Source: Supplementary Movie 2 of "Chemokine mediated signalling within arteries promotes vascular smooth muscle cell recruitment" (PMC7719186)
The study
The authors use zebrafish mutants, mouse embryos and cultured human cells to ask why vascular smooth muscle cells associate with arteries rather than veins during early development. One gene they test is klf2a, which encodes a transcription factor known to be regulated by blood flow.

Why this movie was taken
It checks the circulation of living zebrafish homozygous for a CRISPR/Cas9 8 bp deletion in klf2a (klf2a Δ8/Δ8). Supplementary Movie 1 is the companion film of wild-type siblings. This is a single greyscale panel that looks like transmitted light, with no fluorescent marker described. The region of interest is the axial vasculature (in the paper, the dorsal aorta and cardinal vein of the trunk). The stated acquisition is 20 frames per second over 15 s; the file has 134 frames, about 76 distinct, so its frame timing may differ. No clock or scale bar is visible in the frames supplied, and the age of the animal is not stated for this movie.

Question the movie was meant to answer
What is blood flow through the axial vessels like in klf2a mutants, for comparison with wild-type siblings?

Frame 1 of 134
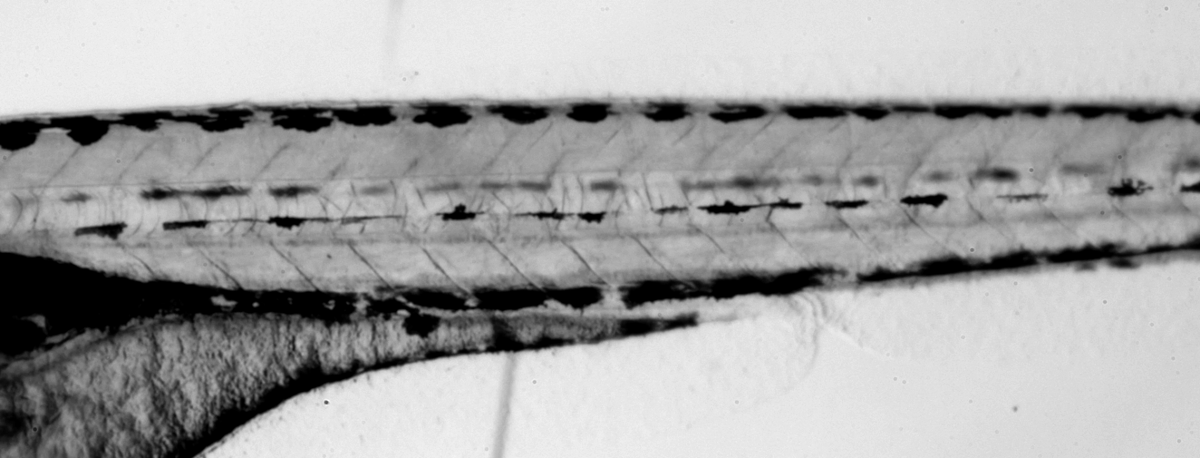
The trunk and tail of this klf2a mutant form a closed circulatory loop. The heart, outside the field toward the head, drives blood tailward through the dorsal aorta beneath the notochord, and the cardinal vein below it carries blood back. Aortic flow normally surges with each beat, whereas venous flow is smoother. Endothelial cells sense the resulting shear, and in other work flow raises klf2a expression. The movie therefore asks whether blood still moves normally when that response gene is disrupted. If it does, a smooth muscle defect would be harder to blame on failed circulation, although gross flow cannot exclude subtler changes in shear.

The animal has built a straight, well-patterned axis: oblique septa divide the muscle into segments, the notochord spans the trunk, and melanophores line the back, flank and belly. The yolk extension tapers toward the vent, so the head lies to the left. Dusky, grainy bands between the notochord and the ventral melanophores probably include the axial vessels, but pigment hides part of this region. Unlabelled red cells should reveal flow as shifting contrast as they absorb and scatter light. I see no obvious pooled blood or swelling here, but one still cannot establish whether blood is moving, in which direction, or how fast.

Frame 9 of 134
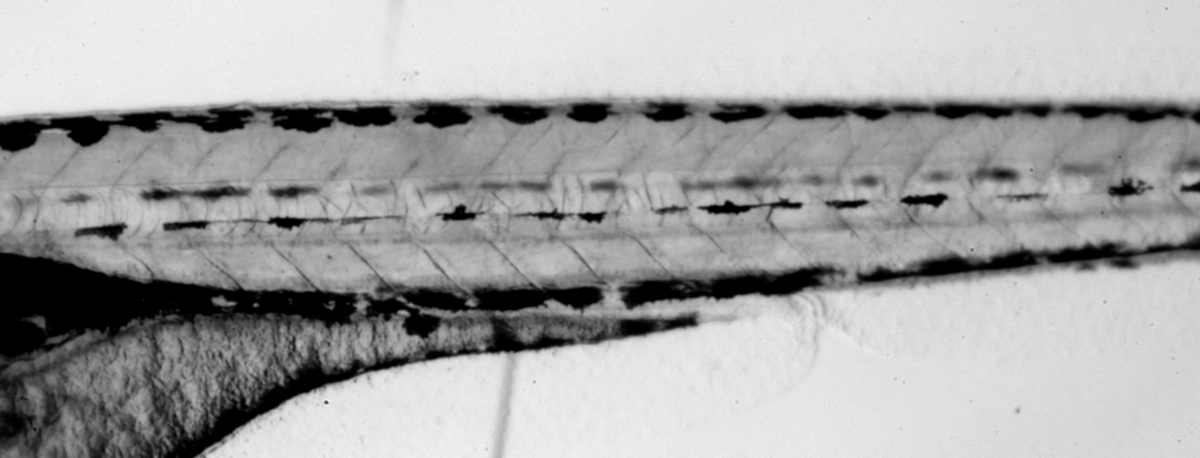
Blood is circulating in this klf2a mutant, in opposite directions in its two axial vessels. Just beneath the notochord, dark clumps of red cells in the dorsal aorta travel tailward; above the ventral pigment, cells in the cardinal vein travel headward. The notochord and muscle septa stay in place between these two lanes, so body movement cannot explain the traffic.

Aortic flow is uneven. At first the trunk aorta carries its cells roughly a sixth of a muscle segment per image, and the clumps travel more slowly farther back. They then slow markedly around frames 6–8, before those behind the vent start forward faster again. This is what a heartbeat should do: ejection pushes the column, and relaxation lets it slow.

Venous cells move much more evenly, about a tenth of a segment per image, as expected after the capillary bed has damped the pulse. The mutation has abolished neither arterial supply nor venous return. One slow phase does not yet establish a beat.

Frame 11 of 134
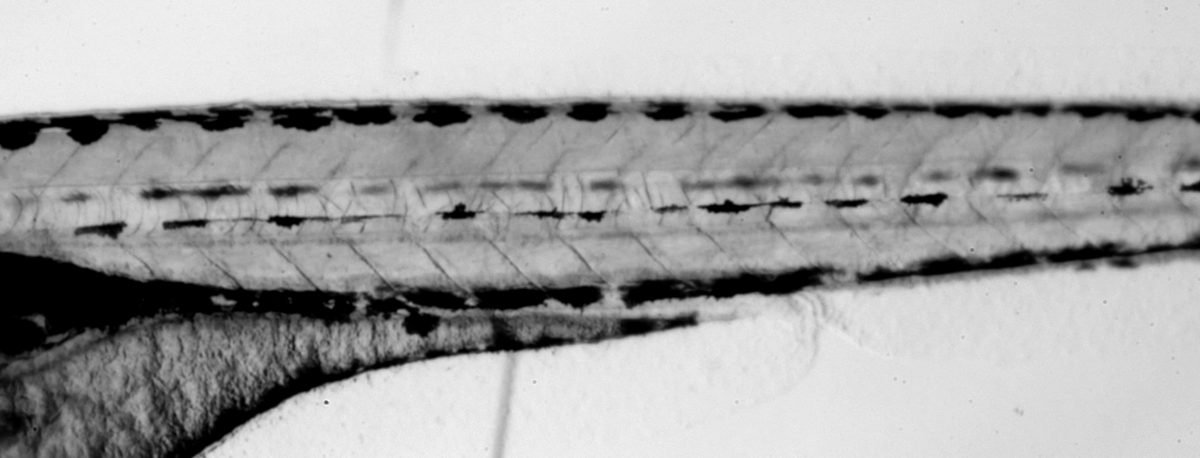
The heart appears to have begun a new ejection, because red cells in the dorsal aorta surge tailward. In the trunk the cells cover about a fifth of a muscle segment per image, where they had almost stalled; behind the vent the same surge is weaker, about a tenth of a segment. The wall of the aorta, branches and peripheral resistance probably take up part of each pulse as it travels.

The column changes from a streak to a diffuse patch to a beaded line as new cells arrive, while the notochord and septa shift by only a fraction of a red cell's length. Uneven packing can change the column's texture, but it cannot make existing clumps move faster together, so pulsatile flow is now the better explanation.

Red cells in the cardinal vein keep moving headward, at nearly their earlier pace. Arterial surging with steadier venous return is the normal pattern of a closed circulation.

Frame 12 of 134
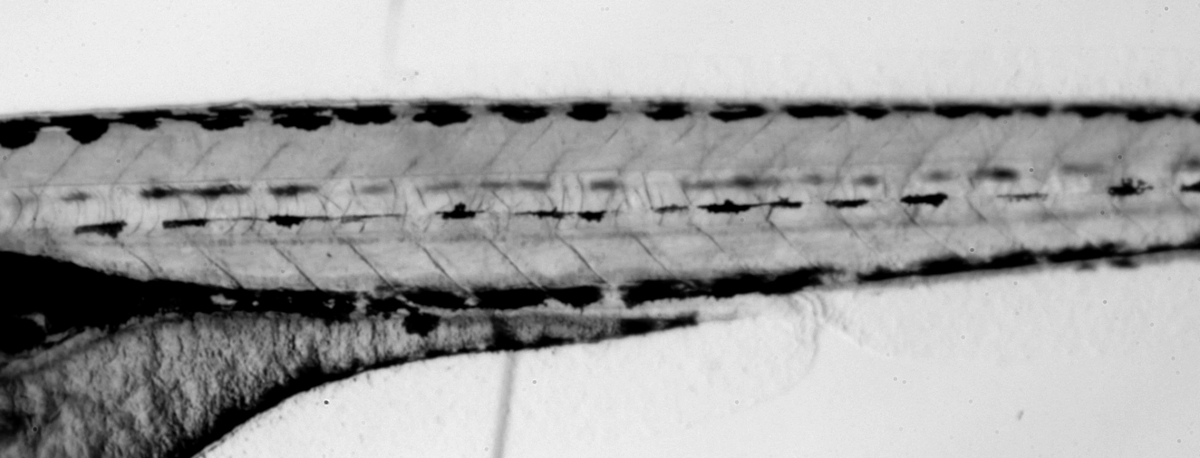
The surge continues but is weakening toward the tail. Red cells in the trunk aorta advance tailward by about a sixth of a muscle segment in this single step, and those nearer the vent by about a tenth. Behind the vent they advance only half as far as one image earlier. The beaded column keeps a similar look because its clumps move on together, not because the blood has paused.

The clumps keep their shape well enough to be matched from one image to the next, so the direction is secure. The fall in speed is best seen in the tail, and it fits the end of an ejection.

Above the ventral pigment, red cells in the cardinal vein move headward by about an eighth of a segment, while septa and melanophores beside them barely shift. Venous return therefore continues through the later part of the arterial surge.

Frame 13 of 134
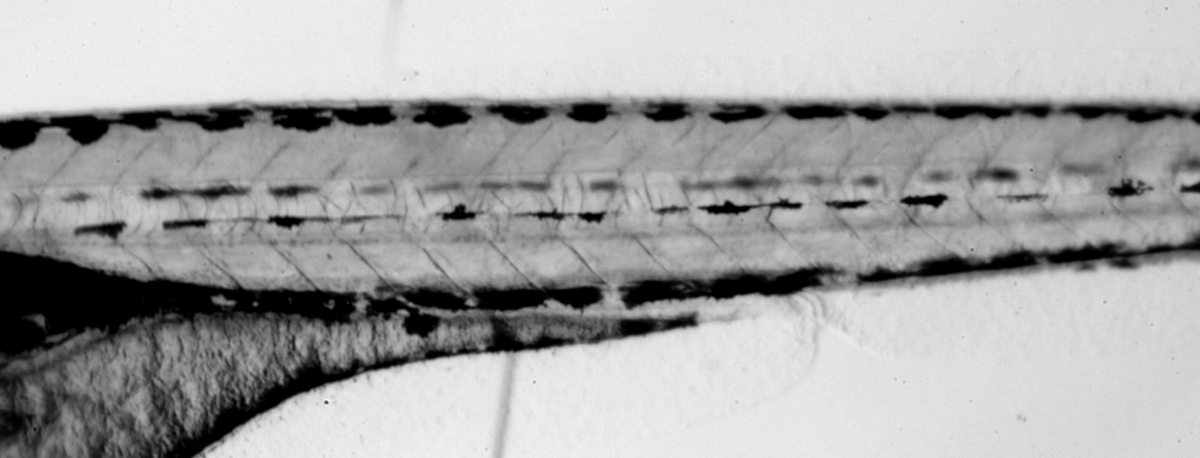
The aorta is entering the slow part of its cycle. Red cells near and behind the vent creep tailward by only about a twentieth of a muscle segment in this step, well below their speed during the surge, and no forward movement can be resolved in the trunk. The clumps stay sharp because they hardly travel during an exposure. Late in the heart's relaxation, recoil of the vessel wall and residual pressure can keep blood creeping forward, which would explain movement without a new ejection.

Red cells in the cardinal vein do not share this slowing to the same degree: they still move headward by about a tenth of a segment. The contrast between a stop-and-go artery and a smoother vein supports a heart-driven pulse, since a shake of the body or of the camera would have affected both vessels alike. Slowing here is not a klf2a defect, because a normal aorta also slows between beats.

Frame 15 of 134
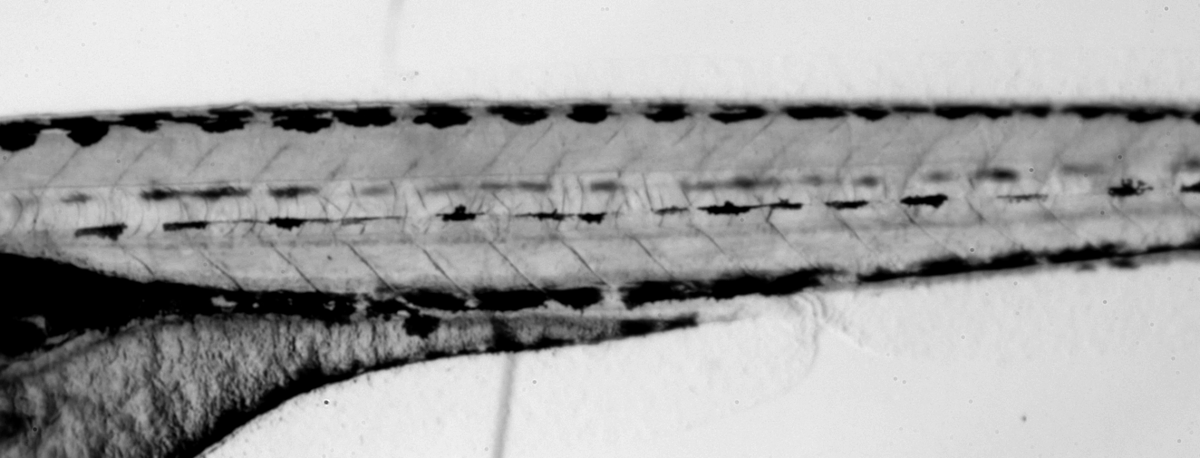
A second ejection probably arrives. Behind the vent, red cells in the dorsal aorta jump tailward by about a sixth of a muscle segment in the one new image of this interval, three to four times the creep of the previous step. In the trunk the beaded column softens to a streak and its cells can no longer be matched, as expected if they move far or blur. The septa beside it stay sharp.

Surge, slowing and renewed surge now make one full cycle of about five to eight images. If those images are 50 ms apart, as the stated camera rate implies, the heart beats roughly 2.5–4 times per second; reported zebrafish rates are 140–180 per minute (PMC7554775). The time between images is uncertain, so this is only a consistency check.

Red cells in the cardinal vein keep moving headward at about their earlier pace, so the longer aortic step is not simply a longer gap between images.

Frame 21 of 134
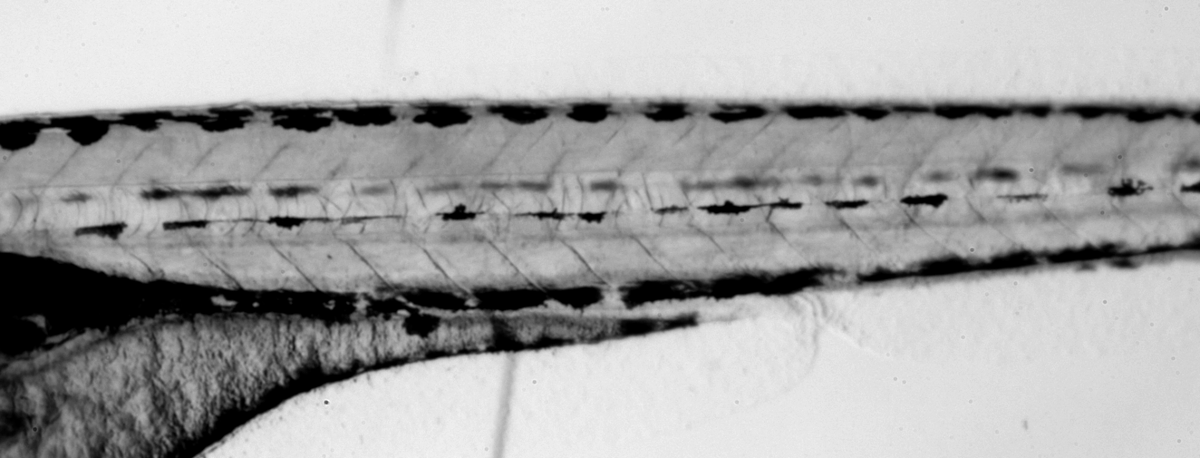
Blood keeps moving tailward through the dorsal aorta, and this is clearest behind the vent. There the red cells shift by about a quarter of a muscle segment between the new images, and one dark clump can be followed for part of a segment. In the trunk the column is a soft, patchy band whose cells have rearranged too far to be matched. Blurring of faster cells would explain this, as would a longer gap between images, because only two new images appear here.

The cardinal vein gives no secure measurement in this interval: its grain is replaced, but matches between images are weak. That is poor sampling rather than evidence of arrest, since a stationary column would have matched best of all.

The notochord cells, septa and melanophores hold their places. Nothing suggests that the circulation has changed state, but two images cannot follow the pulse through a beat.

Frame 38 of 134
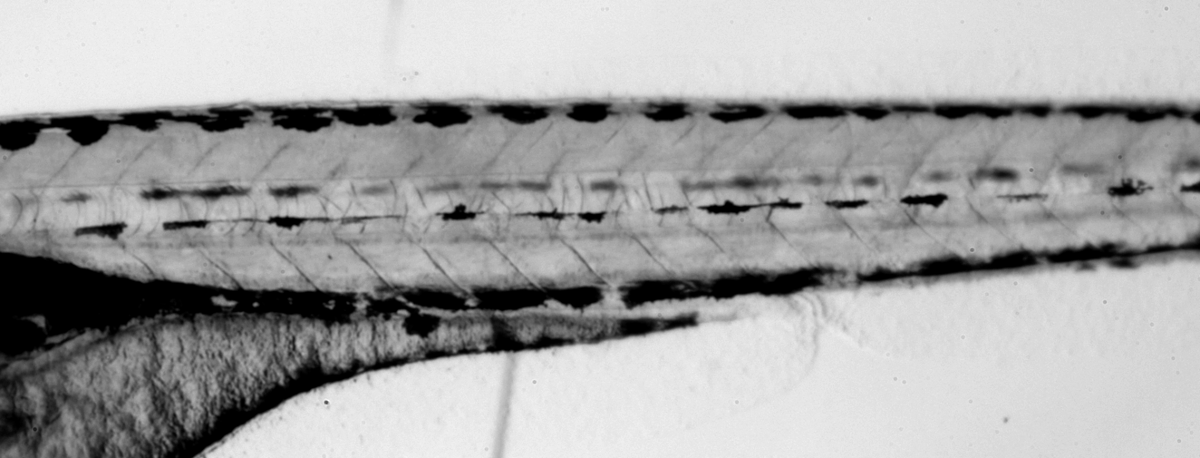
The axial circulation of this mutant carries on in both directions. Behind the vent, red cells in the dorsal aorta move tailward in every step between new images, by about an eighth of a muscle segment on average. In the cardinal vein, cells move headward in most steps, and a pale stretch with fewer red cells is conspicuous above the rear of the yolk extension. In the trunk aorta the cells travel too far, or look too alike, to be matched here.

The overall darkness of both vessels stays nearly constant while the cells within them are replaced. Blood therefore enters and leaves each stretch at a balanced rate, which a stagnant column could not imitate because its cells would stay put.

The notochord, septa and melanophores hold their places. The images are unevenly spaced, so the beat cannot be followed here and shear cannot be calculated.

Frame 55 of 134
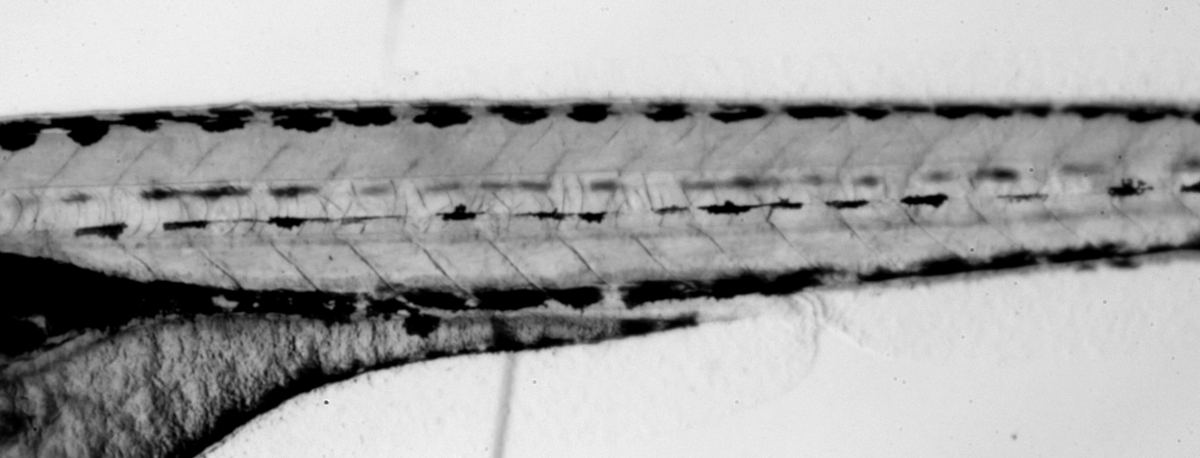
Red cells circulate steadily through both axial vessels. A dark cluster in the dorsal aorta, first seen just behind the vent near frame 46, travels tailward by about one muscle segment by frame 55. Over the whole interval a pale, cell-poor stretch in the cardinal vein drifts about one segment headward above the yolk extension. Such irregular packing marks the flow: the cluster and the gap keep their identity while passing fixed septa, so they are carried by moving plasma.

The scalloped grey bumps above the ventral pigment are therefore red cells in the vein, on their way back to the heart. The vein lies just above the pigment here, and only its lower edge is hidden.

A small clear gap in that pigment, near the front of the yolk extension, widens slowly while neighbouring gaps keep their size. Gut movement or a shift of pigment could cause it; the slow, lasting change does not look like blood.

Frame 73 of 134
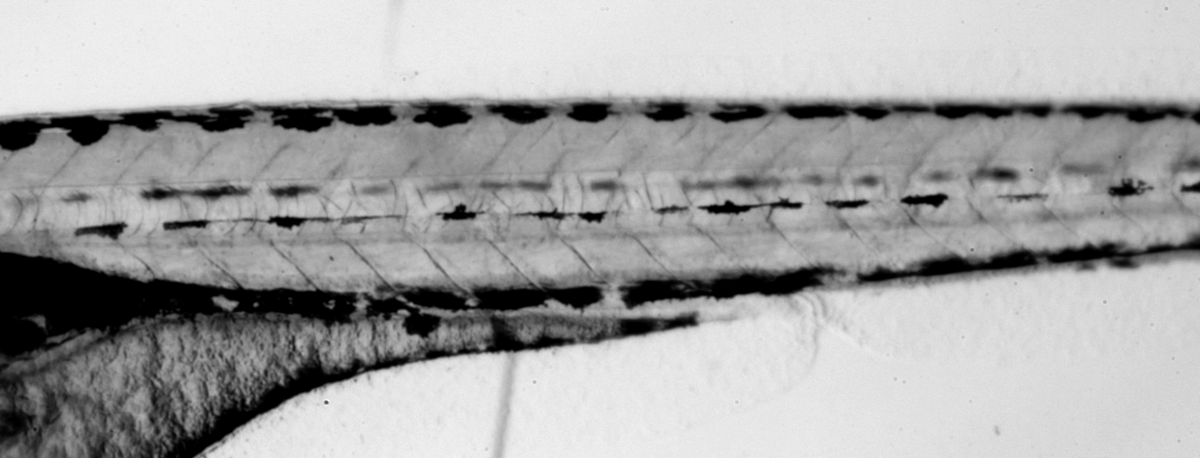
The mutant's trunk is perfused through its segmental vessels as well as its axial ones. Fine vessels run dorsally between the muscle blocks, and in neighbouring ones red cells often move opposite ways: up from the aorta in some, down toward the vein in others. This is how arterial and venous segmental vessels divide the work, and in other work wild-type fish keep them in about equal numbers (PMC6737902).

Aortic clusters still travel tailward behind the vent, one covering about a segment in ten frames. The pale stretch in the cardinal vein moves nearly two segments headward. Flow has not weakened.

The muscle does not contract, so the heart rather than swimming probably drives this blood. The fish is probably anaesthetised, although this is not stated. Tricaine at working doses can weaken ventricular motion before it slows the heart (PMC2291041), so comparison needs matched conditions. Intact muscle would not itself prove perfusion, because larvae can oxygenate by diffusion for about a week (PMC4073266).

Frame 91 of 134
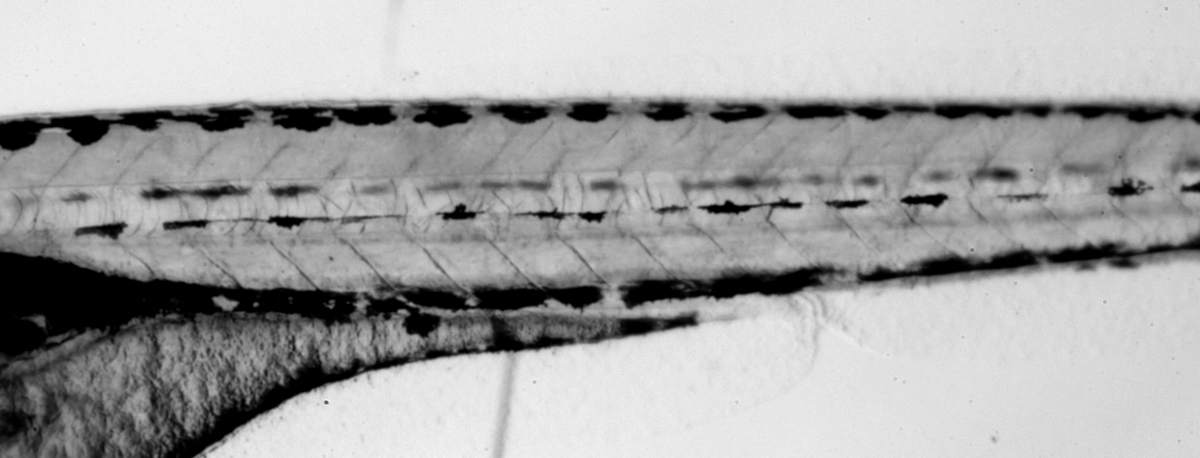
Arterial supply and venous return both continue without a change of state. Behind the vent, two separate groups of red cells in the dorsal aorta move tailward by about a third of a muscle segment or more, the faster covering most of a segment. In the cardinal vein, cells move headward in every step between new images, about a fifth of a segment each time, and the pale stretch runs on over the yolk extension until it blends with denser blood. Segmental vessels still carry cells, some dorsally and some back toward the vein.

Neither axial vessel distends or gathers a stationary pool. A mild circulatory picture is not surprising: another klf2a mutant line, sh317, had normal vessels, heart rate and aortic velocity at two days (PMC4624238). The related gene klf2b is expressed in vessels, but knocking it down in those mutants uncovered no defect, so compensation by klf2b is less obvious than it sounds. Nothing here tests that, and shear is not measured.

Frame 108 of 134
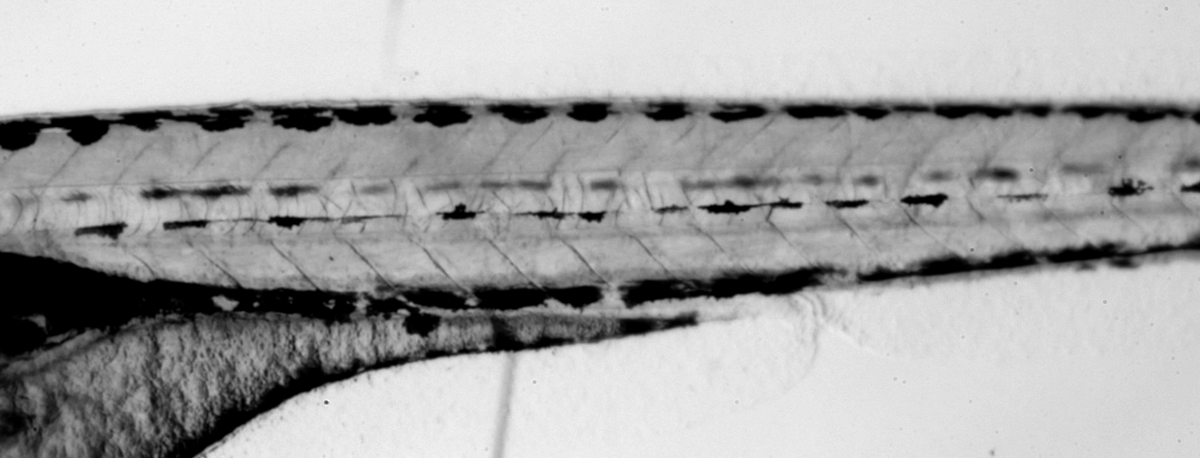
A denser batch of red cells passes through the mutant's cardinal vein. A dark stretch above the yolk extension moves about one muscle segment headward between frames 99 and 108, darkening that part of the vein as it goes. Its movement shows that this is a change in packing, probably set by how cells drain from the tail and segmental vessels, rather than pooling.

Behind the vent, red cells in the dorsal aorta move tailward in every step between new images, and one small clump covers about a segment over the same frames. In the trunk, the column turns from a soft streak to separate clumps while the septa crossing it stay equally sharp. Slower cells or looser packing could each do that, and the uneven sampling cannot tie either to a phase of the heartbeat.

The mutant therefore keeps arterial and venous flow. Whether its pulse or shear matches wild type remains untested.

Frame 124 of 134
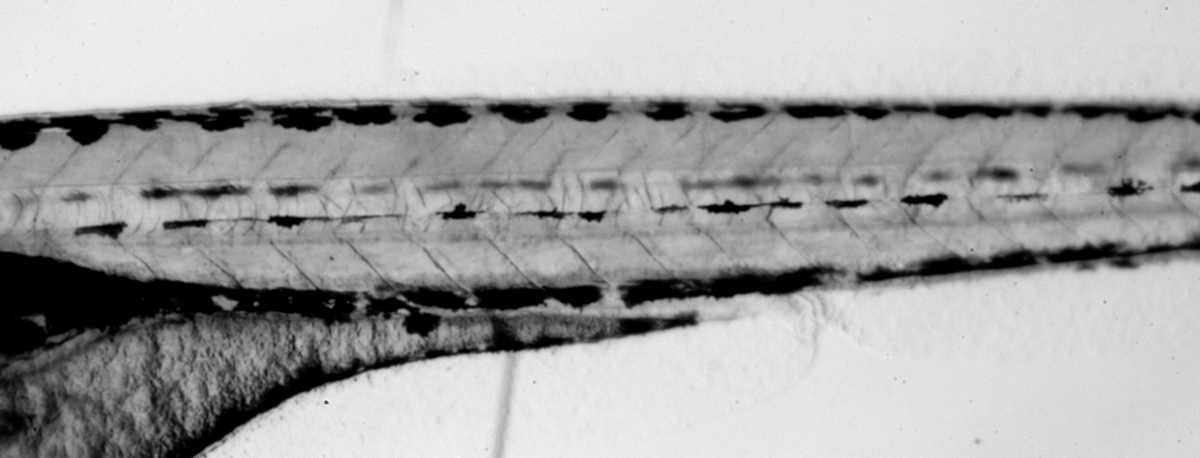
Circulation continues in both directions. A dark group of red cells in the dorsal aorta moves tailward from the level of the vent by nearly one muscle segment between frames 111 and 119, while the septa beside it stay fixed. In the trunk, the column alternates between streaky and clumped, as cells arrive in different densities and at different speeds.

In the cardinal vein, cells move headward in every step between new images, about a quarter of a segment each time. The vein above the yolk extension stays slightly darker than at the start of the movie, so it is probably carrying more red cells. That could look like the start of congestion, but the cells are not slowing: they pass through this stretch as fast as before, and the vessel does not visibly widen. Denser packing in moving blood is the better reading.

Arterial supply and venous return are both present. Equal shear in mutant and wild type is still unproven.

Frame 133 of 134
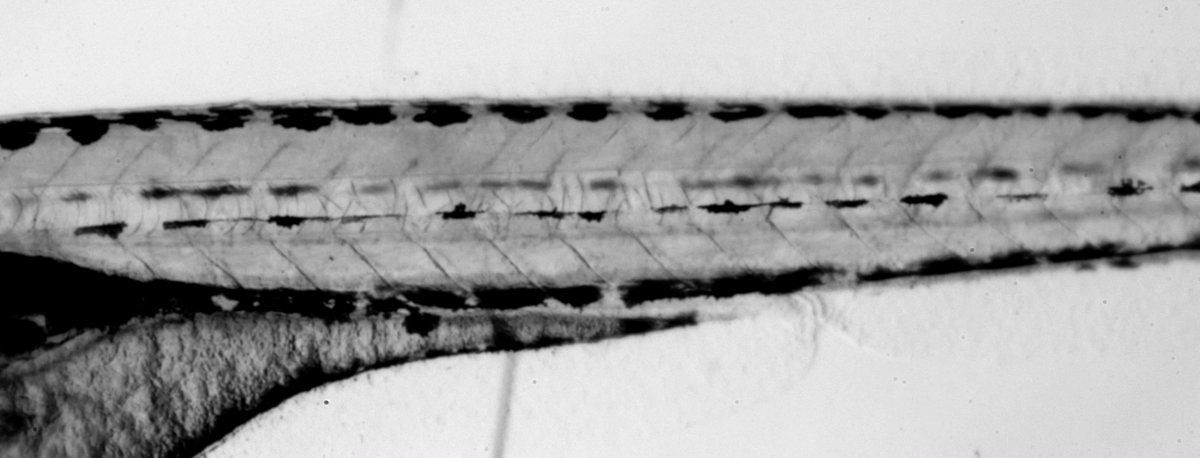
The mutant's blood is still circulating as the movie ends. In the cardinal vein, a dense group of red cells moves most of a muscle segment headward between frames 126 and 133. Behind the vent, cells in the dorsal aorta still move tailward in every step between new images. In the trunk aorta, the softly beaded column fades to a paler, more even streak, which faster cells or a stretch with fewer cells would both explain.

Some of the constant shading of the aortic band may be the lower edge of the notochord, so the flow is read from the travelling clumps, not from darkness.

Overall, this klf2a mutant sends blood tailward in the aorta in pulses early in the movie, returns it headward in the vein, and perfuses segmental vessels, without visible swelling or a stationary pool. That argues against failed circulation as a simple explanation for any smooth muscle defect. Absolute speed and wall shear still need measuring against several wild-type siblings.

